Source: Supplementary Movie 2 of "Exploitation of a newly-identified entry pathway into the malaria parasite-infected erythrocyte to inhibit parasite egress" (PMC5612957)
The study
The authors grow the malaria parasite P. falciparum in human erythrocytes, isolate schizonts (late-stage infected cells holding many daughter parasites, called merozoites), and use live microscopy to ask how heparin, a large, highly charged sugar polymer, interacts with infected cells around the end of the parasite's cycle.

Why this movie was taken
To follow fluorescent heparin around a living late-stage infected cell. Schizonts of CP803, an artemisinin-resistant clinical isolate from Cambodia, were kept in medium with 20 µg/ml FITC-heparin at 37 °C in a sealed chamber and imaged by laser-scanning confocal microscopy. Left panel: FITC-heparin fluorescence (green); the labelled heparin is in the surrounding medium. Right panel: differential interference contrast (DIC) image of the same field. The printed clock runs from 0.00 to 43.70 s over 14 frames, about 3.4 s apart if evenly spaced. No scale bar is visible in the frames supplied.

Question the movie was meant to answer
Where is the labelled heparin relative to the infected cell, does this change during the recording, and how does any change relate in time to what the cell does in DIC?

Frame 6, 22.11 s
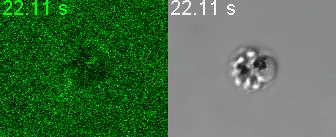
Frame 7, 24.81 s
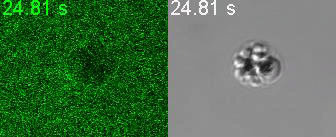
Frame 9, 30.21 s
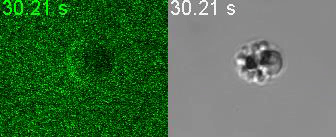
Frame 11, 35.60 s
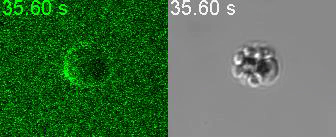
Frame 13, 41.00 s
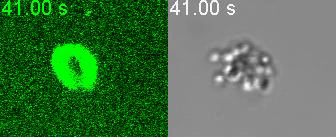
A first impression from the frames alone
Heparin labelling starts at one patch and spreads round the rim before rupture. Seen: a weak, ragged FITC patch on the merozoite-side edge at 22.11 s persists at 24.81 s, becomes a broken arc by 27.51-30.21 s, and brightens to about twice the medium by 38.30 s. It also lengthens round the cell, and its brightest part stays in roughly the same sector. DIC shows no rupture in this period. Known from other work: the host membrane becomes leaky shortly before it breaks, and a probe that binds the skeleton then labels the circumference. Inference: uniform leakiness would not readily give a focal start. Heparin may enter through a local weak spot and spread along the inner face, or skeleton breakdown may itself spread from one pole. Outer-face changes, merozoites pressed against the rim, or shielding by the compartment on the other side are alternatives.

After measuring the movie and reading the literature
Labelled heparin gathers one-sidedly before rupture
In the one infected red cell filmed, labelled heparin began to gather along one side of its edge about 11-16 seconds before it burst, while a compartment on the other side stayed dark; a spread from a single entry point is not shown.

The decisive tests for a focal entry site cannot be run: there is one cell, one plane, no membrane or vacuole marker, and no companion movie of the same event. The tests that could be run do not establish spread.

What is seen in that cell (1 of 1) is a one-sided heparin rim before rupture. No sector of the edge rises clearly above the medium in frames 1-5. The lower-left sector then climbs to z = 16.7 and about 2.2 times the medium at 38.30 s, while DIC still shows a closed cell. The cell has burst by 41.00 s. Background gradients are small, and the rim frames are not appreciably saturated. The proposed first patch at 22.11 s is not secure: it has no more local contrast than other sectors and extends outside the cell. Onset is likely at 24.81 s and clear at 27.51 s, where two maxima are visible rather than one patch.

A fixed one-sided profile growing brighter explains 95.5% of the change. Whether the remainder is real widening depends on the noise model: p = 0.001 with constant noise, robust to centring error, but p = 0.18 when noise grows with brightness. A fixed profile would produce the observed order of onsets about a third of the time.

Inside the cell, the merozoite half fills from 0.76 to 1.35 times the medium while the smooth compartment with the second pigment body stays near 0.6. The paper shows that vacuole membranes exclude heparin and that the inner host membrane and merozoites bind it. I therefore favour, at about 55%, ordinary pre-egress permeability made one-sided by a sealed compartment on the other side. The cause is untested, and the compartment's identity as a second parasite is inferred. It does not explain the brightest point within the merozoite half, and the darkest point lies 126-175 degrees from the bright direction, only roughly opposite. A tilted section or a local entry site each remain possible at about 15%; single-site vacuole opening, as published for that membrane, at about 10%.

The paper already shows this arc, with arrows, in Fig. 4C and states entry just before rupture. What is left is its timing, angle and the dark compartment, in one cell. Other work shows probe entry round the circumference before breakage; two older key papers were inaccessible.

Fast 3D imaging of many singly and doubly infected cells with both membranes marked and a non-binding polymer would decide.

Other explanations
1. Local weak spot in the host membrane with inward spread (about 15%). For: stable 210-degree maximum; fixed profile rejected under constant noise, with or without centre jitter. Against: not rejected under signal-scaled noise (p = 0.18); onset order expected in 35% of fixed-profile simulations; two maxima at 27.51 s. Untestable: entry above or below the plane; diffusion faster than 2.7 s sampling.
2. Vacuole opening at one site and exposing one pole first (about 10%). For: single-site vacuole rupture is reported; merozoites become distinct at 16.7-24.8 s, just before labelling. Against: no vacuole marker here; that paper puts minutes between the two ruptures.
3. Tilted section, uneven focus or cell rotation (about 15%). For: single plane; DIC pattern changes f6-f7. Against: the sector is stable for six frames; the left interior fills too. Not excluded without 3D.
4. Refraction, illumination or display (about 3%). Against: background quadrants within about 8% of the mean, no bright rim in f1-5. It may explain the f6 smear.
5. Outer-face binding (about 2%): the paper reports none on intact cells over 120 min, but this movie cannot tell inner from outer face.

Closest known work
Nearest: PMC5612957 (opened; source). Fig. 4C already shows the one-sided arc before rupture with arrows. Left as new: only its measured timing and angle, and the interior split, in one cell.
PMC5500368 (opened, passages): phalloidin signal round the host circumference just before egress; with E64 it coincides with vacuole rupture. Different probe; no one-sided start in the passages read.
PMC10325081 (opened, passages): same phalloidin assay, round the circumference.
PMC3564835 (opened, passages): pre-egress poration seen as external calcium entry.
PMC13183284 (opened, passages): vacuole membrane ruptures at a single site that widens; different membrane.
PMC5824807 (not opened, search listing): P. berghei gametocyte sequential rupture.
PMC3541015, PMC5380091: tried, not in the open collection, so earlier reports of one-sided permeability cannot be excluded.

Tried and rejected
- f6 (22.11 s) as onset: rejected, no local contrast beyond other sectors.
- Onset order as evidence of a moving front: rejected; a fixed profile gives that order in 35% of simulations.
- Rank-1 test as proof of spread: withdrawn; result depends on the noise model (p = 0.001 constant, 0.18 signal-scaled). Centre jitter is not the reason.
- Illumination or saturation as the source of the arc: judged unlikely for f8-12.
- Random-ring null: too few placements, replaced by patch nulls.
- Repeat in Movies 1 and 3: impossible.

